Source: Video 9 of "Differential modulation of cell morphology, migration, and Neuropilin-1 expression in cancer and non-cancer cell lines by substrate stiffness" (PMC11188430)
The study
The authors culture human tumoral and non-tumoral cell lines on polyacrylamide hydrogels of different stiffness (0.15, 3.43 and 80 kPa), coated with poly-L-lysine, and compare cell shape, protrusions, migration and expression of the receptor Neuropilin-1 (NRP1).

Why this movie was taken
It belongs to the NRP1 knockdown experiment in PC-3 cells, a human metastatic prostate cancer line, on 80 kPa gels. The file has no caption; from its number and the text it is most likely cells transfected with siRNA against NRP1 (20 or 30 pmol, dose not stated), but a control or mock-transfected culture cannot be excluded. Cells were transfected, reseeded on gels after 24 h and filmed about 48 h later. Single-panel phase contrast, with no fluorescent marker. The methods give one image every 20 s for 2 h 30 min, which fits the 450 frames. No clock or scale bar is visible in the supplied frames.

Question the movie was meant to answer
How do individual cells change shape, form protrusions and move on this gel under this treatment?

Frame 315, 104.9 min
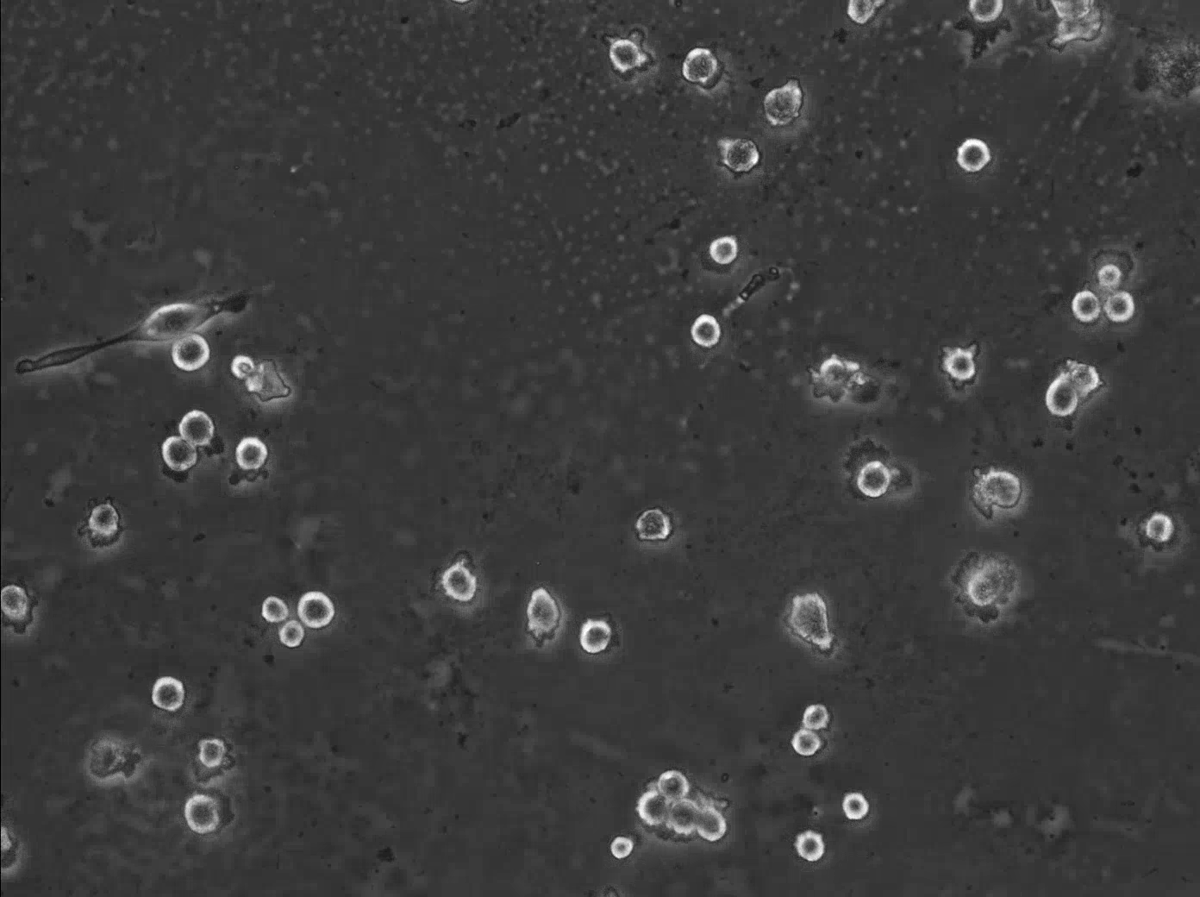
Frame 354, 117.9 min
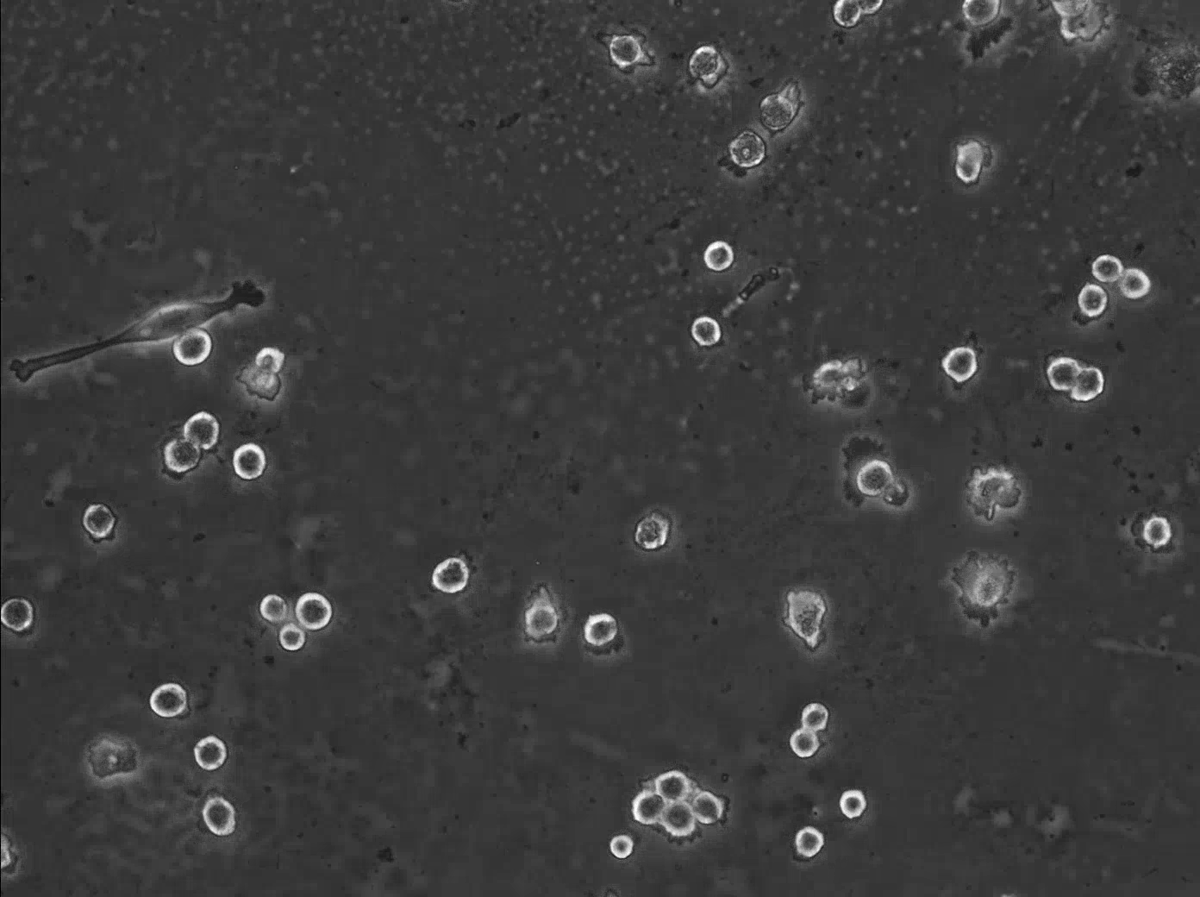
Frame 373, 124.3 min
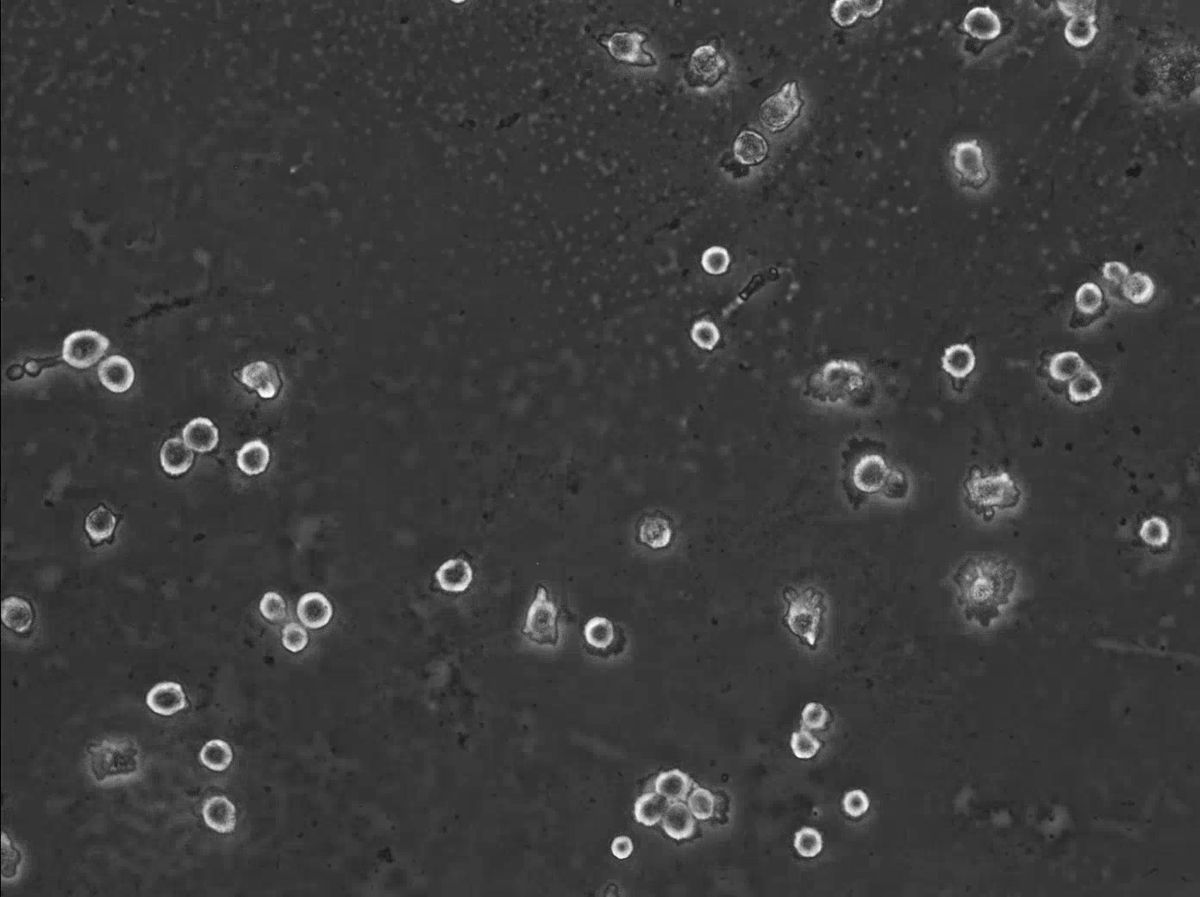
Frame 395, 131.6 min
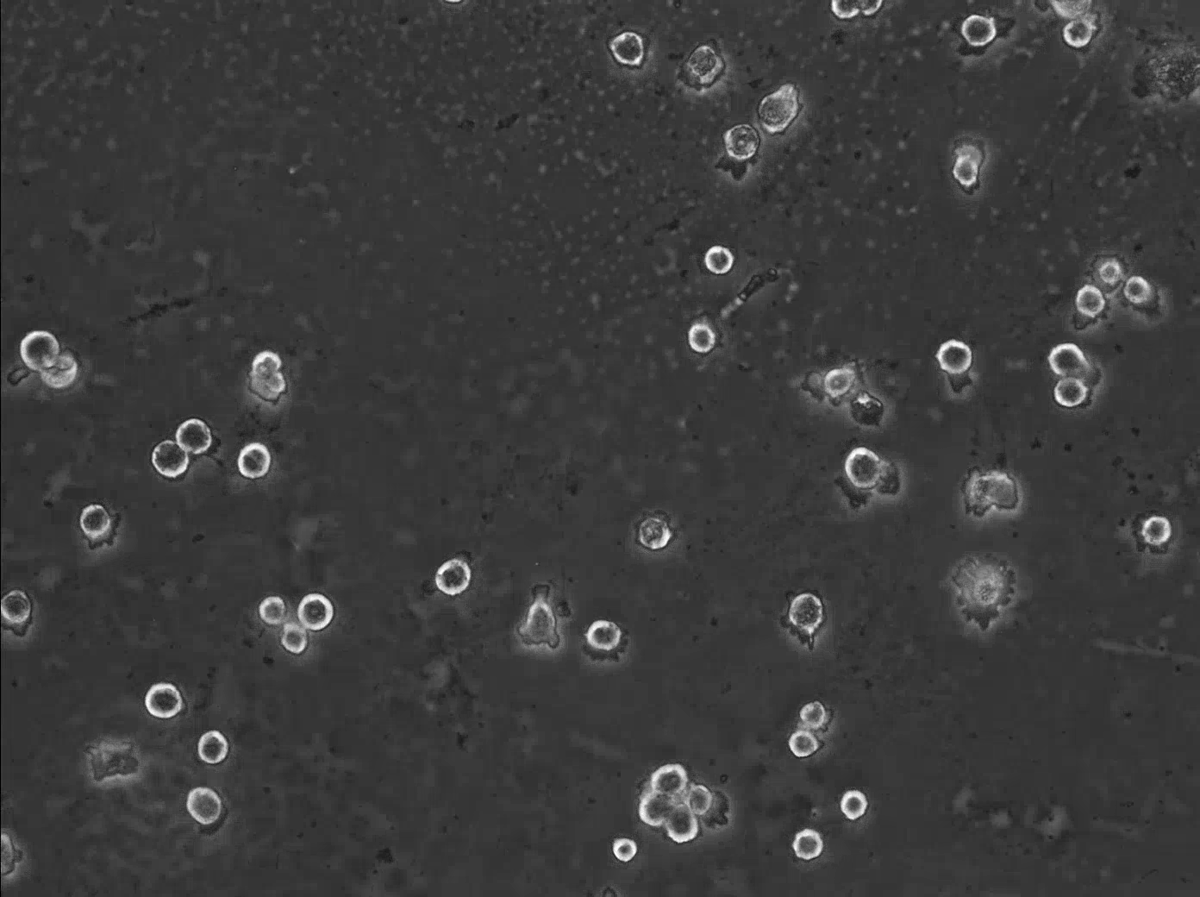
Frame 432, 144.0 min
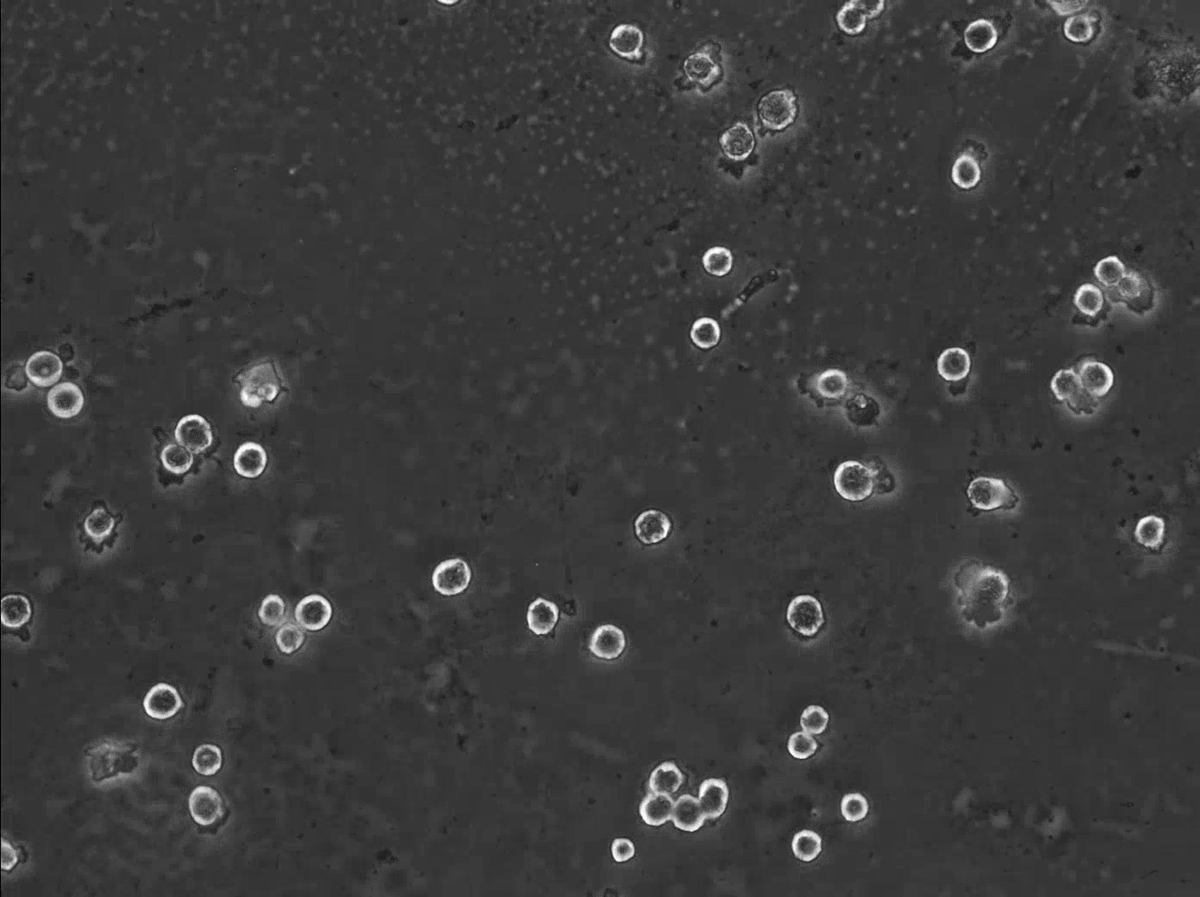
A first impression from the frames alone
A round cell jumps with a recoiling spindle in the same 20 s. Seen: between 121.6 and 121.9 min the spindle's forked end lets go, and its round neighbour moves more than its own diameter the same way while staying in contact. Other cells do not jump, so stage shift is excluded. At 128-132 min the two still travel together and partly overlap. Known: recoil of a tensed cell is fast, and crawling is far slower. Inference: stored tension in one cell passes through a cell-cell link and strips a weakly held neighbour off the gel. If so, elastic recoil can displace a bystander cell, a passive form of movement that track-based migration scores would count as motility. A membrane tether or sticky surface could replace a true junction.

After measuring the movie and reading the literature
Recoiling cancer cell yanks its round neighbour along
When one end of a stretched prostate cancer cell let go of the gel, the cell snapped back and a round cell touching it moved with it by more than its own width within 20 seconds; this happened in 1 of 8 contact cases examined.

What is not known comes first: the bond between the two cells, the tension stored in the spindle, the order of movement within 20 s and the neighbour's grip on the gel cannot be tested in these films. And the event is 1 of 8 contact cases.

A stretched PC-3 cell on a stiff gel holds on at two ends. In this movie (20 pM siRNA against NRP1 by the supplement's label) the spindle at the left lost its right, forked end between frames 365 and 366 and shortened towards the end that still held. A round cell touching its lower side went with it. That part of the first reader's account is right.

The round cell moved 48 px, more than its 28-36 px diameter, then 15, 7 and 3 px. The spindle body moved about the same, by eye, and the vector between them hardly changed in the jump. Before, the round cell had never stepped more than 5.4 px. Background stayed within 0.2 px, nearby round cells within 1 px, and image change elsewhere was ordinary. Stage movement and missing frames are out.

The mechanism is partly supported. The body was leaving the side where the round cell sat, so it pulled rather than pushed. Both crept together for two frames before, and their small movements were already correlated (0.66 and 0.54) while two control cells' were not (-0.07 to 0.17). This favours an adhesive link over fluid drag without showing the link. 'Stripped off the gel' goes too far: the neighbour was round and wobbling and left no visible residue.

It did not repeat in SV6, SV7, SV8 or SV10, all searched, every hit resolved. Single-cell recoils are common there, but the seven other neighbours examined moved only 0-8 px; in SV9 frame 170 a large touching cell did not move.

The paper already reports elongated PC-3 cells whose protrusions abruptly retract, and marks one in Fig. 3A. Figs 4, 6, 7 and 8 and the supplement show no passenger, and at 20 pmol the NRP1 drop is small, so a knockdown link is not claimed. Slingshot recoil (PMC6414652) and dragging through contacts (PMC8460252) are known. What remains is one clean instance of the two combined. It would count as motility under the paper's box rule, but at this frequency the effect on scores is probably small.

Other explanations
1. Fluid entrainment by the recoiling body without adhesion (about 7%). For: the round cell is loose and close. Against: near-equal step, kept offset, joint slow creep, coupling before release, contact kept 28 min. Not excluded at 20 s; no loose debris near enough to test it.
2. Sweep or push by the retracting right arm (about 4%). For: the arm passes just above the round cell. Against: the cell keeps its place beside the body and shares its displacement.
3. Stage shift, dropped frame or splice (<1%). Against: checks. A weak local disturbance that triggered the release is not fully excluded: the top-edge cell also moved in frames 364-366, though slowly.
4. Active jump by the round cell (<2%). Against: 9 times its largest earlier step; no protrusion seen.
5. Incompletely separated daughters (about 5%; a variant of the link, overlapping the main reading). Against: a gap is visible at about frame 25 and contact tightens by 75-100; a thin bridge would be invisible.

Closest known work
Nearest opened: PMC6414652 (passages), slingshot migration: trailing adhesion failure gives sudden recoil and fast translocation. Differs: the fibrous matrix recoils and moves the cell itself; no attached neighbour in the passages read.
PMC8460252 (opened, passages): zebrafish forerunner cells dragged by a spreading epithelium through apical contacts. Same: passive movement through a contact. Differs: slow, in the embryo, defined junctions.
PMC11188430 (source, opened): same cells and gel; single-cell abrupt retraction; no passenger.
PMC5988567 and PMC4398973 (search abstracts only): forces through cell contacts in contact inhibition of locomotion; there cells repel.
What is left as new: one filmed instance of a neighbour carried by another cell's recoil. Six searches found no such paper; that is a limited search.

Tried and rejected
Stage shift, dropped frame and splice rejected. Simultaneous top-edge spike inspected: small gradual shift. Repeat sought among the largest local changes in four movies and by round-cell jump search in all five: none. The first coupling estimate (0.65/0.58) could have included the partner's ring; redone with a clear window and two control cells. SV10 frame 70 fit failed (score about 0.2) and is not used; SV9 frame 18 pair did not move but was not clearly touching, so it is not counted. Knockdown versus control not tested: one event. First script failed on an import.

